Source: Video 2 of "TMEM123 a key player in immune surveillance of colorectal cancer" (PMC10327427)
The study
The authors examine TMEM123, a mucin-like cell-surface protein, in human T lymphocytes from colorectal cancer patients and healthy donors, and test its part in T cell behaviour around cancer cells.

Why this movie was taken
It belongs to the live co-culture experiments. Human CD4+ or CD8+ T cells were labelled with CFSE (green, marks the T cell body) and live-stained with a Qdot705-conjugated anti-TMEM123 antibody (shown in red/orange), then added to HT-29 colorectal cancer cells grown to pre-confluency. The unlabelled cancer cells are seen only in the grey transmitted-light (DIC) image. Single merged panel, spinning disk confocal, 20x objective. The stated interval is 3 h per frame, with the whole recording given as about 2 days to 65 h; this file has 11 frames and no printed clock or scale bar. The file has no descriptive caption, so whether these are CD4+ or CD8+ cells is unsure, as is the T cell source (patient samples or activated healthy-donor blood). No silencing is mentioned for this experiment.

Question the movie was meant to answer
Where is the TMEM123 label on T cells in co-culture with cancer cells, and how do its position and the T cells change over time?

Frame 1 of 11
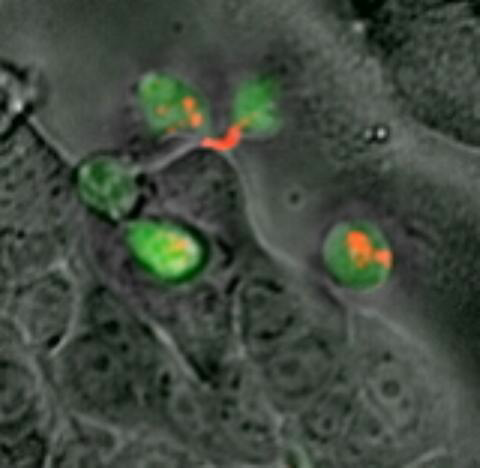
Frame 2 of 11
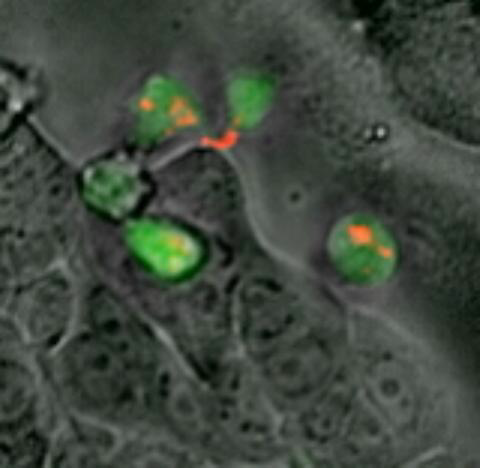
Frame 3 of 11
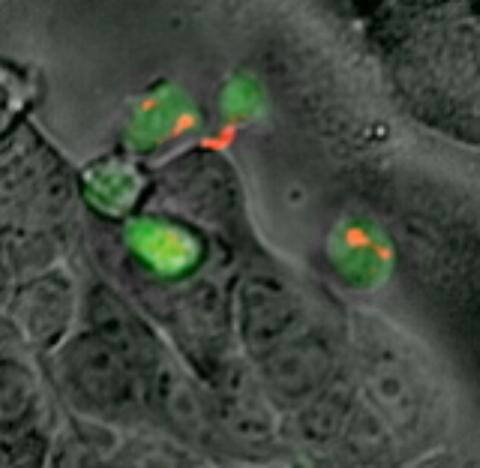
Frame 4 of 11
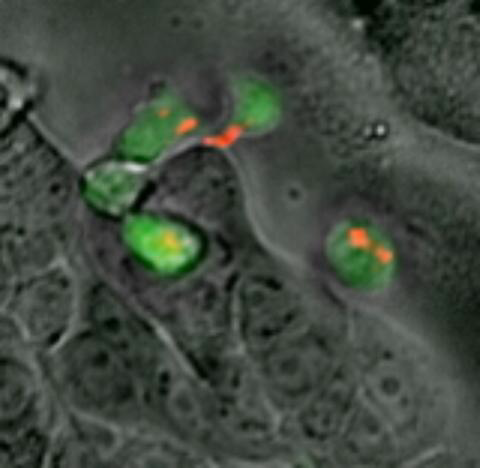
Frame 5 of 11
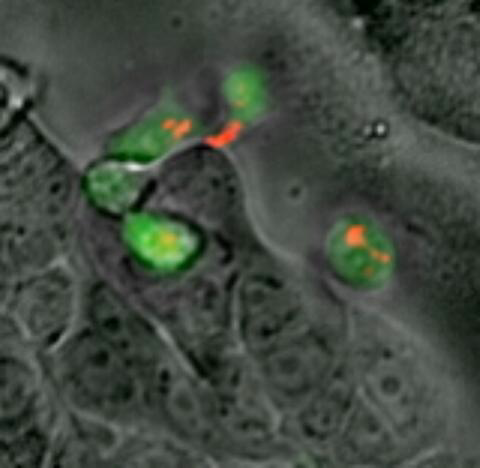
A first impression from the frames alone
A CFSE-poor, TMEM123-rich strand acts as a pivot, then the cell body draws down onto it. Seen: in frames 1-8 the dense strand lies mostly outside the CFSE-filled body, and its foot stays on nearly the same piece of colony edge while the body leans, swings and stretches. In frames 9-11 the separate strand disappears. The base slides, becomes compact, and the CFSE body ends directly on it. Known: T cell rears with persistent LFA-1 adhesion can elongate and stay attached. Inference: this may be a thin adhesive uropod or tether that is later shortened or reabsorbed by moving the body to the anchor, instead of releasing the anchor. That end point differs from ordinary rear detachment.

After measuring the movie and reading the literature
An anchored T cell tail shortens without letting go
In one clip, one human T cell stays at the edge of a cancer-cell colony by a thin antibody-labelled tail while its body swings and stretches, and by the end the tail looks like a compact patch under the body instead of having let go; whether it shortened, tilted or partly broke is not settled.

What decides the mechanism was not recorded: there is no membrane dye, z-stack, cut or adhesion block for this experiment, and no silencing. So the shape change is seen, while adhesion, contraction and any role of TMEM123 are untested.

The shape change is real in one of five T cells in the movie. A bright TMEM123 strand joins the cell to the tip of an HT-29 colony. After drift correction its outer end stays within about 7 px for nine frames while the CFSE body swings and stretches from about 60 to 112 px. By frames 10-11 the strand is 24 and then 20 px long instead of 38-49, and the body reaches a compact patch inside the old footprint. This holds at four red thresholds and with two other green thresholds, but at the strictest red threshold it starts a frame earlier, so I do not call it abrupt.

Several measurements limit the first reading. The body centre hardly nears the strand (44-52 px, then 45 and 40), so a stretched rear meets the anchor and the whole cell is not hauled in. A red fragment stays on the edge, and label in the window falls to 39k in the last frame. Partial rupture is possible. The DIC outline also sharpens in the last frames while control areas do not, so tilt or settling probably contributes; the fixed foot and earlier in-plane stretch argue against it alone.

Across both short co-culture movies, three cells carry an external stalk. The full sequence is in one. A second, in Video 1, shows its neck rounding and closing on the body, but its patch slides and the size of the gap depends on colour unmixing. The third touches no cancer cell, yet keeps its stalk, which also looks shorter as it fades. Nothing here shows a process specific to cancer contact.

The clip's clock is doubtful: cancer-cell texture barely changes over ten intervals, unlike cells in a 10-minute movie, though those cells were moving. I infer an interval well below 3 h.

The best explanation is an ordinary anchoring uropod. The authors already call these structures likely uropods and anchoring hotspots, and show TMEM123 in ezrin- and LFA-1-positive protrusions. Figure 6A uses frame 1 of this field; Figure 7 and the supplement text do not add the event. In the nearest paper, T cell rears held by LFA-1 thin, elongate and rupture when calpain is blocked; others describe anchoring in collagen and lasting uropod contacts. What is left as new is one cell that ends with a shortened, retained anchor. A fast z-stack with a membrane dye and a Fab label would separate shortening, tilt and rupture.

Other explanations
(a) Tilt or settling through one focal plane: 0.35 as a contributor, 0.15 as the full explanation. For: DIC detail around the body rises from 0.8-1.3 to about 1.5 in frames 9-11 while three control areas stay flat or fall, and CFSE edge sharpness rises from 0.09 to 0.11. Against as sole cause: fixed foot, in-plane lengthening before compaction, and Video 1 shows compaction with DIC detail flat at 0.8-1.0. No z-stack, so it is not excluded.
(b) Partial rupture, proximal part retracting and a distal piece left: 0.25. For: separate fragment and lower red in frame 11. Against: the body stays at the edge; the piece may be the left cell's.
(c) Strand shared with the left T cell: 0.1. The distal end points to it, but the main mass follows the right cell.
(d) Antibody/Qdot capping or clumping shapes the patch: 0.25 as a contributor; no Fab or fixed-cell control.
(e) Drift or channel lag: under 0.05 for the main change; lag could displace the flank beads.
These overlap and do not sum to 1.

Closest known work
Nearest opened: PMC2994845. With calpain blocked, T cell rears stay attached through LFA-1, elongate as thin LFA-1 extensions, and rupture. Same: thin receptor-rich rear extension, elongated body. Different: drug-treated, on ICAM-1, ends in release.
PMC2276041 (opened): uropods transiently anchor T cells to collagen fibres, then detach. Different: matrix, detachment as end point.
PMC2965768 (opened): a uropod keeps stable contact with another T cell for over 20 min. Different: HIV-Gag cells, no shortening reported in the passages read.
PMC10431918 (opened): delayed uropod detachment and elongation in neutrophils.
PMC10327427 (source, opened): uropod-like anchoring.
PMC3619129 (abstract only): ezrin/flotillin uropods.
Left as new: only the end state, compaction onto a retained foot on a cancer-cell edge, in 1 cell. Not found in the searches, which cover open titles and abstracts.

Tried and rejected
First local registration locked onto moving T cells, giving false shifts up to 19 px; replaced by tracking the HT-29 tip. First body masks cut the cell in frames 10-11; redone in checks. 'Abrupt between frames 9 and 10' was dropped after the threshold test. 'Body hauled to the anchor' was dropped for this cell because its centroid hardly approaches. A nucleus-patch clock test was erratic (0.52-0.98) and is not used. Video 1 gap sizes vary with the colour factor, so only the direction and the strand shape are used. Bleaching and saturation do not explain the compaction: at most 10% of strand pixels are saturated, and the round cell's red is steady after frame 1.

